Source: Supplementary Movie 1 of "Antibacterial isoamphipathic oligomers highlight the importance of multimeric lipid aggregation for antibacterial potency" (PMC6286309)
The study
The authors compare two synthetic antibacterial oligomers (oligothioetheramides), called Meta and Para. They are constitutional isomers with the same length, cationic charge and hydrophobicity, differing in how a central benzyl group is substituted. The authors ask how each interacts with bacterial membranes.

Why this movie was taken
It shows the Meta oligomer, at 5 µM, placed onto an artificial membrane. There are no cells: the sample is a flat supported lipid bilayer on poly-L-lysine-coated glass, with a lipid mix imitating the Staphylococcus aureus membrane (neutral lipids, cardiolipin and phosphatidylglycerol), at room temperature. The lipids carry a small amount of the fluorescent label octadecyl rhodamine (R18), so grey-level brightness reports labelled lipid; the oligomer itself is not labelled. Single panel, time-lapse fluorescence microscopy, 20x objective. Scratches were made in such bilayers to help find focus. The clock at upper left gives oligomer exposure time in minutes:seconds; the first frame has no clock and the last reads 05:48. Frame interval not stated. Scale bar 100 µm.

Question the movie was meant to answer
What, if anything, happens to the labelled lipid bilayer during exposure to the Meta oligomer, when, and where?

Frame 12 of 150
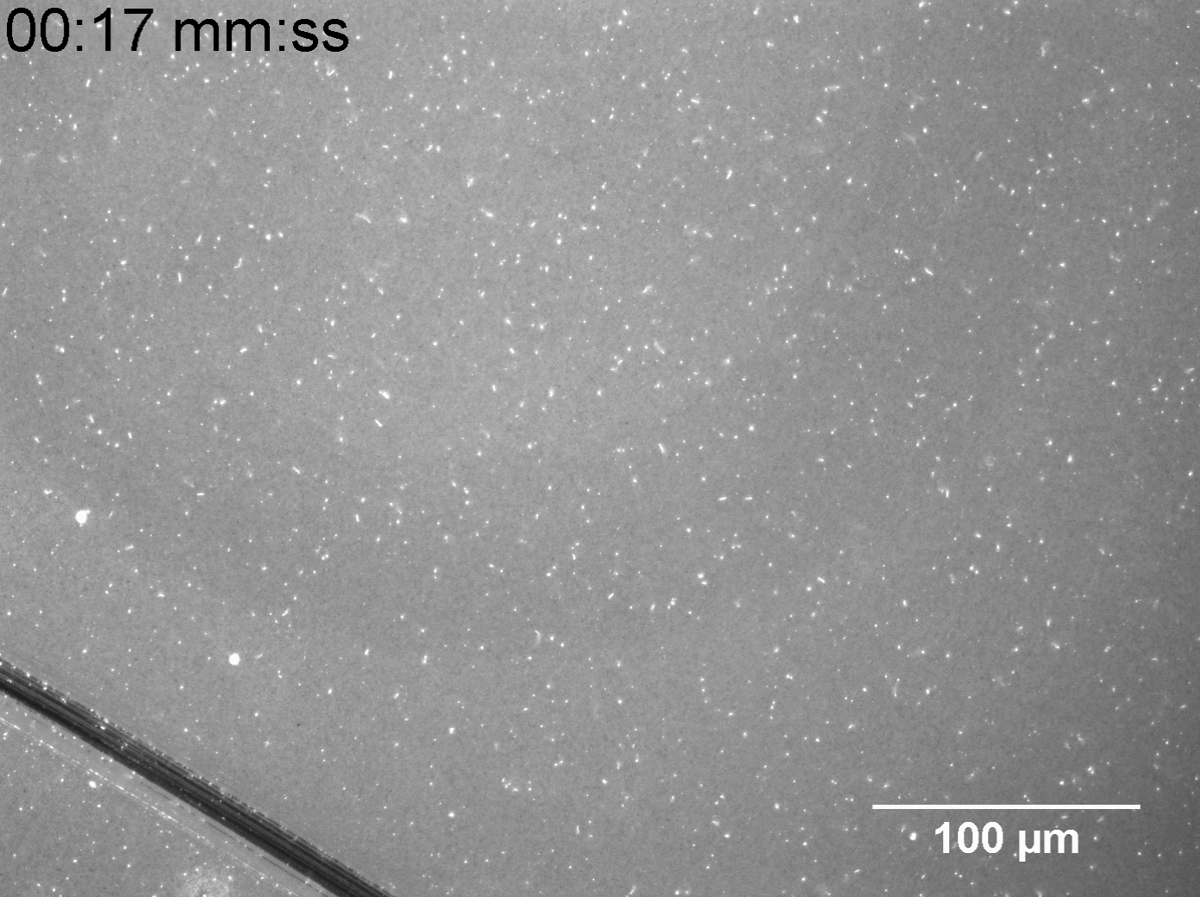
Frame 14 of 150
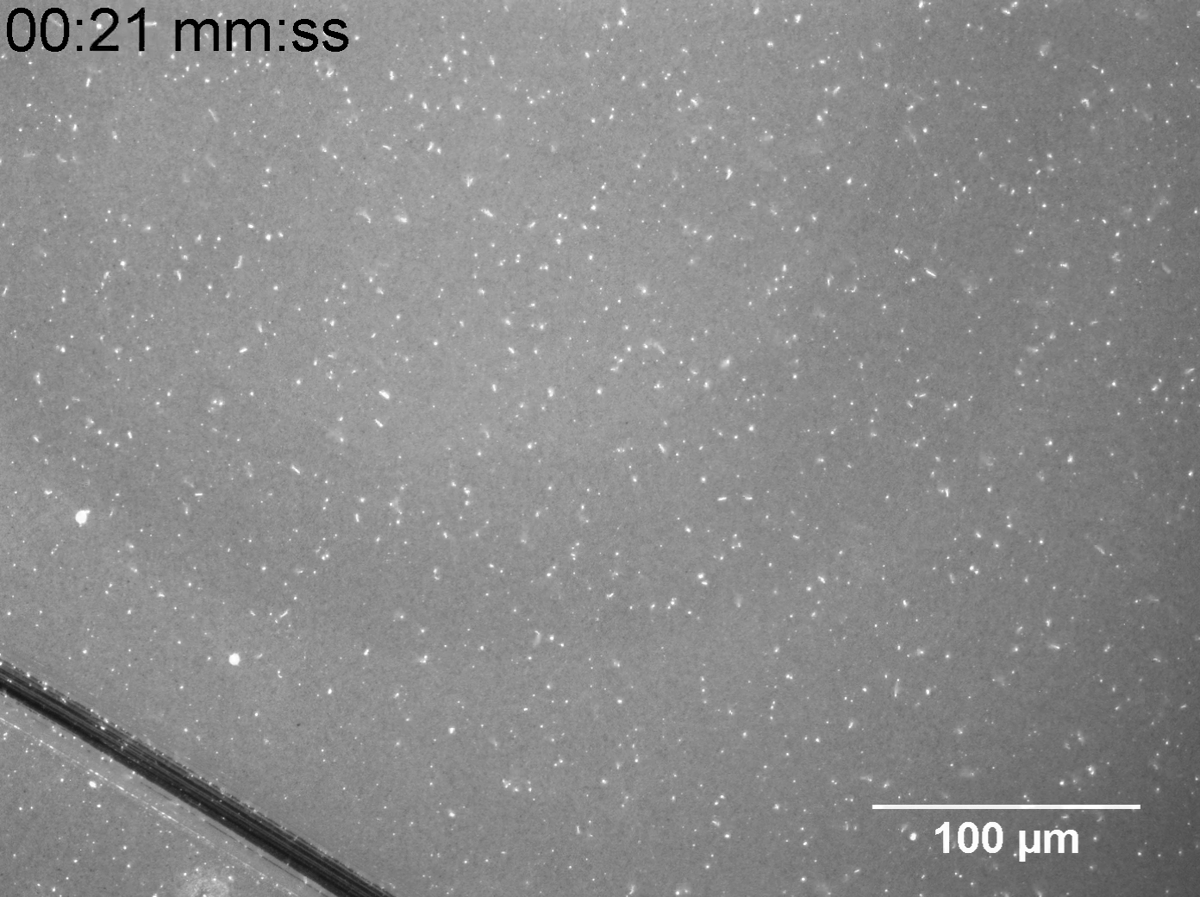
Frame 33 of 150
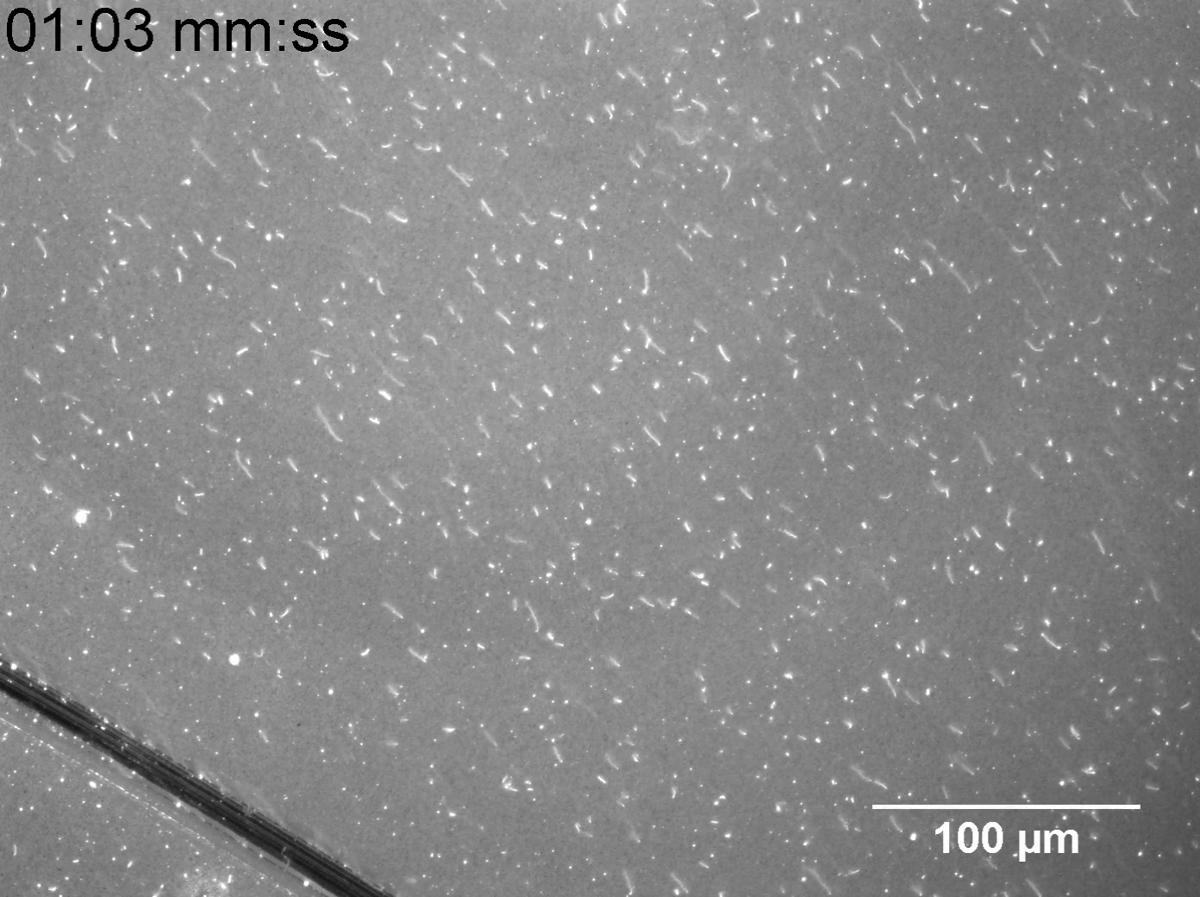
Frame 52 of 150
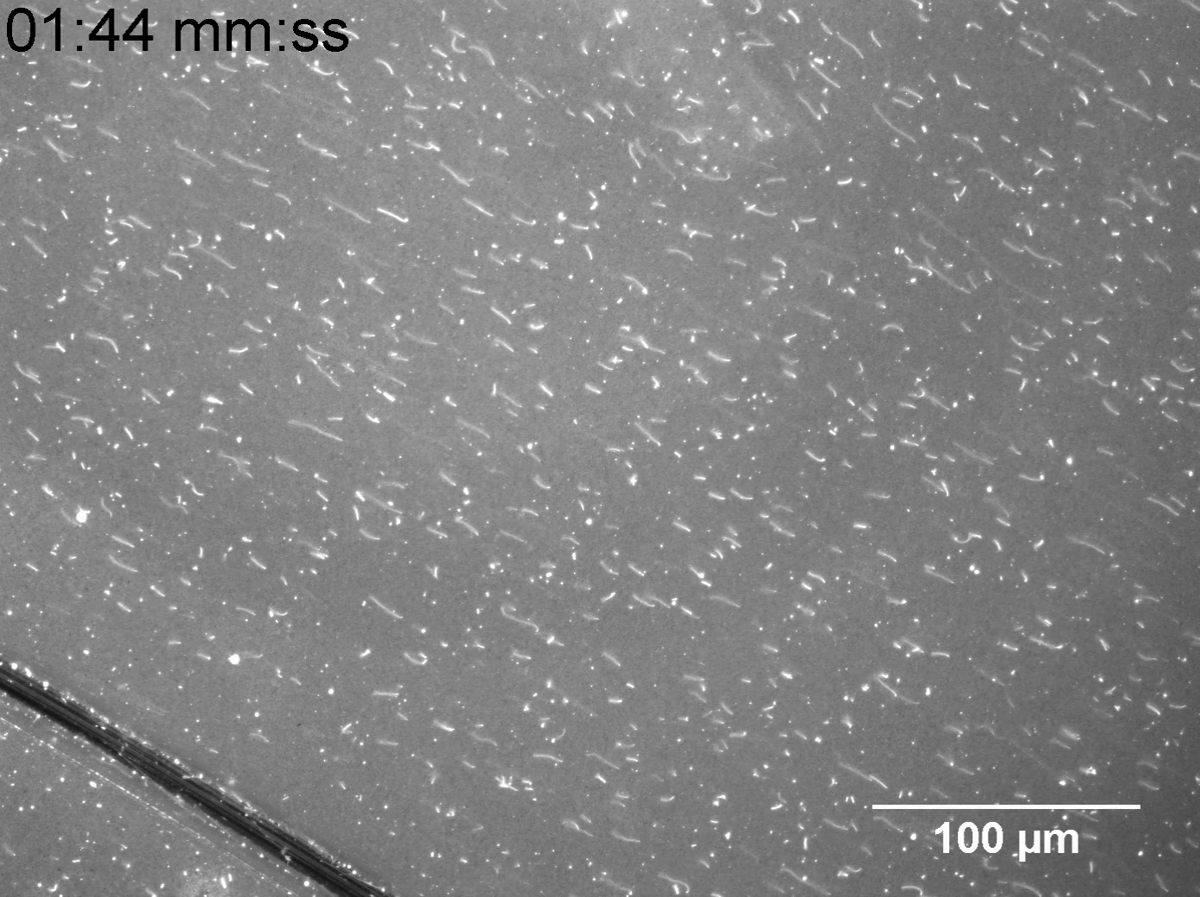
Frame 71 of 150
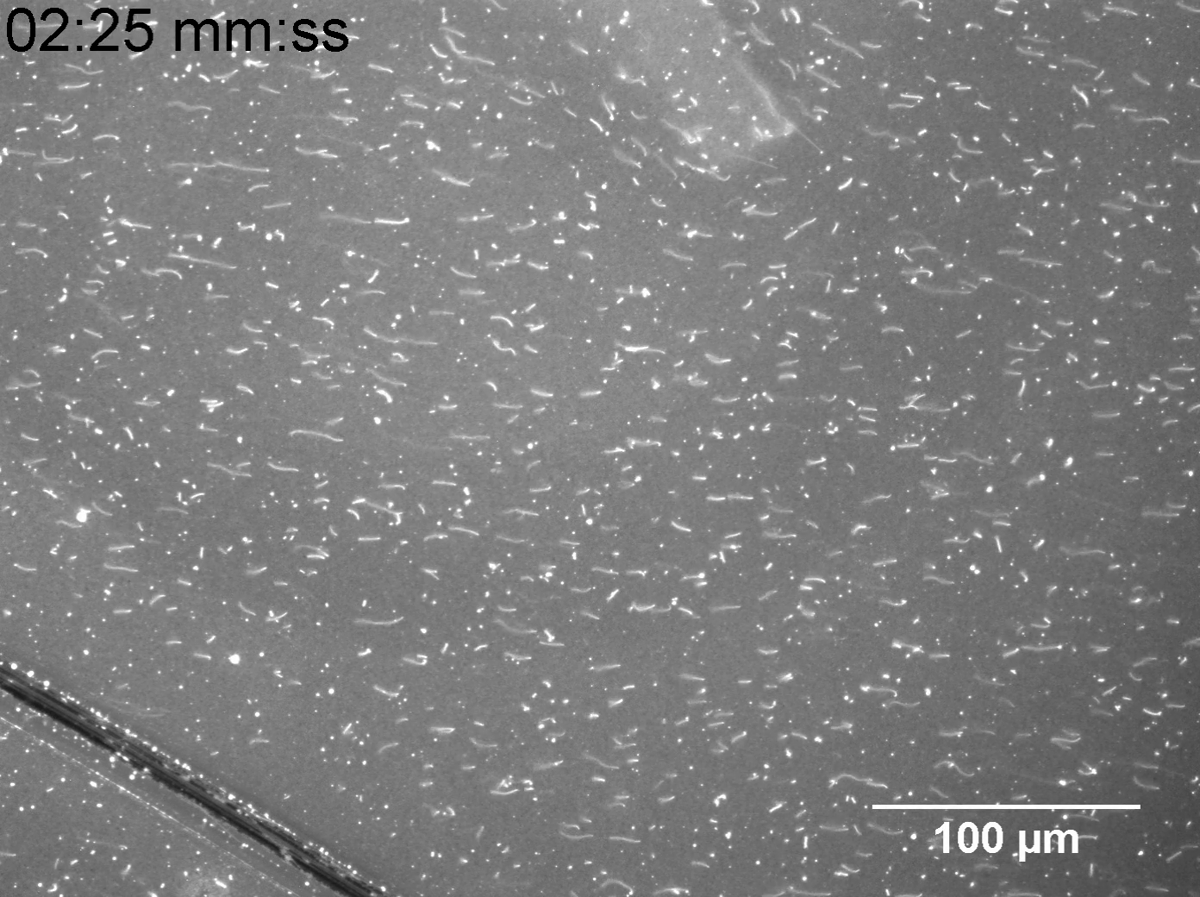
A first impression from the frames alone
A tubule-poor zone beside the scratch exists before the edge visibly spreads. Frames: protrusions near the scratch are already sparse at 00:17. Later this margin, and the strip on the far side of the scratch, carry mostly compact spots, while long tubules fill the open sheet. Because the edges do not clearly move until about 02:00, visible spreading cannot explain the early deficit. Inference: a free edge may relieve compression at once by shedding lipid or by invisible edge motion, or scratching may have changed lipid density, adhesion or the number of pre-existing buckling sites. The zone's width could report how far stress is screened by friction with the support.

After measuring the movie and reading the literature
Membrane beside a scratch grows shorter lipid tubes
When an antibacterial oligomer makes an artificial membrane throw out lipid tubes, those close to a scratch stay shorter in all three movies, but in only one movie can this be seen before the cut edge starts to fill the gap, and the cause is untested.

The cause of this finding cannot be tested here. Every edge was made by scraping, and there is no scratch-free or oligomer-free movie. What can be tested is the strip itself.

What is seen. The oligomer makes a flat bilayer throw out bright spots that lengthen into tubules. Near the scratch they stay shorter in 3 of 3 movies. In Movie 1 the strip 8-40 µm above the scratch is below all 400 random strips for length in 5 of 5 frames, from 00:17 to 05:48; at 02:01 it is 2.45 against 5.05 µm. It holds about half the protruded lipid per area. Margin objects are not blurred and mirrored corners are near normal, though at 00:17 two of three corners are also slightly short.

What the first reader had wrong. Protrusions are fewer only at first and only above the scratch: 3.4 against 5.8 per 1000 µm² at 00:17, no different by 01:03. On the far side they are never fewer, only shorter. So this is mainly stunted growth. Sustained edge spreading is measurable from about 01:22, not 02:00.

Timing. The deficit precedes sustained spreading in Movie 1 only. In Movie 3 the edge moves before or as protrusions appear, and in Movie 2 it gains lipid before the margin is clearly affected. In Movie 1 the upper edge may have advanced 0.3 µm by 00:17, enough to hold the lipid then missing from the margin. But this is under one pixel, partly reverses, is absent on the lower edge, and a separate lipid measure shows no early gain. The budget fails to close at 00:30-01:03.

Meaning (inference). Relief of compression at a free edge is the leading reading, about 50%. A margin altered by scraping is the main rival, about 30%: it is already slightly dim and speckled before protrusions form. Movie 2 counts against both, since its edge moves early and grooves flank its scratch, yet its deficit is weakest. A sharp 40 µm width, needed for a friction length, appears in 1 of 3 movies.

In print. The passages, Fig. 4 and Supp. Figs 10-15 that I examined treat scratches as focusing aids and count aggregates over whole fields. The nearest paper opened shows LPS voids forming away from boundaries. A measured strip of stunted tubules beside a free edge is what remains new, and it is modest. The deciding test is patterned, untouched edges beside scratched ones.

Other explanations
Scratch-modified margin (30%): scraping thinned, loosened or debrided the bilayer or poly-L-lysine.
- For: deficit present at 17 s and of little-changing width in Movie 1; margin already dimmer at f4-5 (0.92 at 2-6 µm, 0.97 at 12-20 µm); more pre-existing specks within 30 µm (2.2-2.4 vs 0.5-1.1 per 1000 µm² beyond 60 µm); side grooves in Movies 2 and 3.
- Against: dimming has gone by 20-40 µm while the deficit reaches 40 µm, and illumination or haze could cause it; Movie 2 has visible side grooves but the weakest deficit.

Lipid sink at the edge (10%): aggregates on the torn rim drain the margin.
- For: a bead line brightens along the edge.
- Against: little gain before f39.

Altered oligomer supply near the scratch (under 5%): adsorption to exposed poly-L-lysine is unlikely as both are cationic; untested.

Optical or field artefact (under 5%): mirrored corners near normal from f18, objects not blurred; slight shortening in 2 of 3 corners at f12 speaks weakly for it.

Chance patchiness: under 2% for size in Movies 1 and 3; not excluded for Movie 2 before f40.

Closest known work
PMC4444833 (opened in passages), nearest opened: LPS on patterned bilayers makes voids where the bilayer is least interrupted by boundaries. Same: boundary-dependent remodelling favouring interiors. Differs: voids not tubules, monolayer borders not free edges, explained by ordering and segregation. Left as new: a measured strip of stunted protrusions beside a free edge.
PMC12735085 (opened in passages): Pep-1 attacks bilayer patch edges first and makes protrusions in continuous bilayers. Same: edge versus interior contrast. Differs: AFM, small patches, edge erosion, no depleted margin.
PMC13217610 (opened in passages): tubes from supported membranes set by tension and lipid exchange, tension varying over hundreds of µm. Differs: thermal, no oligomer, no scratch.
PMC6286309 (source, opened in passages): same movies, no edge dependence.
PMC8537239 (abstract only): simulated temporin tubular protrusions, no edges.
From memory, not read: Domanov and Kinnunen (temporin tubules); Staykova and colleagues (compressed bilayers shedding tubes; the id I tried, PMC3107265, was not open); Adams 2014 (PMC4052278, not open). That edge relief is an expected kind of result rests partly on these unread leads.

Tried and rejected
Vignetting: mirrored corners near normal, except slight shortening in 2 of 3 at f12. Defocus: margin objects narrower, not wider. Drift: frames 1-4 only. Pre-existing specks: commoner near the scratch, so they hide rather than create the early number deficit. Permanent number deficit in Movie 1: rejected from f33 on. Far-side sparsity: rejected. Deficit ahead of edge motion as a general rule: rejected, 1 of 3. Sharp 40 µm width as a general rule: rejected, 1 of 3. A first budget and null-strip script gave no output and was redone; cut-off Movie 2 lines were retested. Far sides of Movies 2 and 3 were not tested.

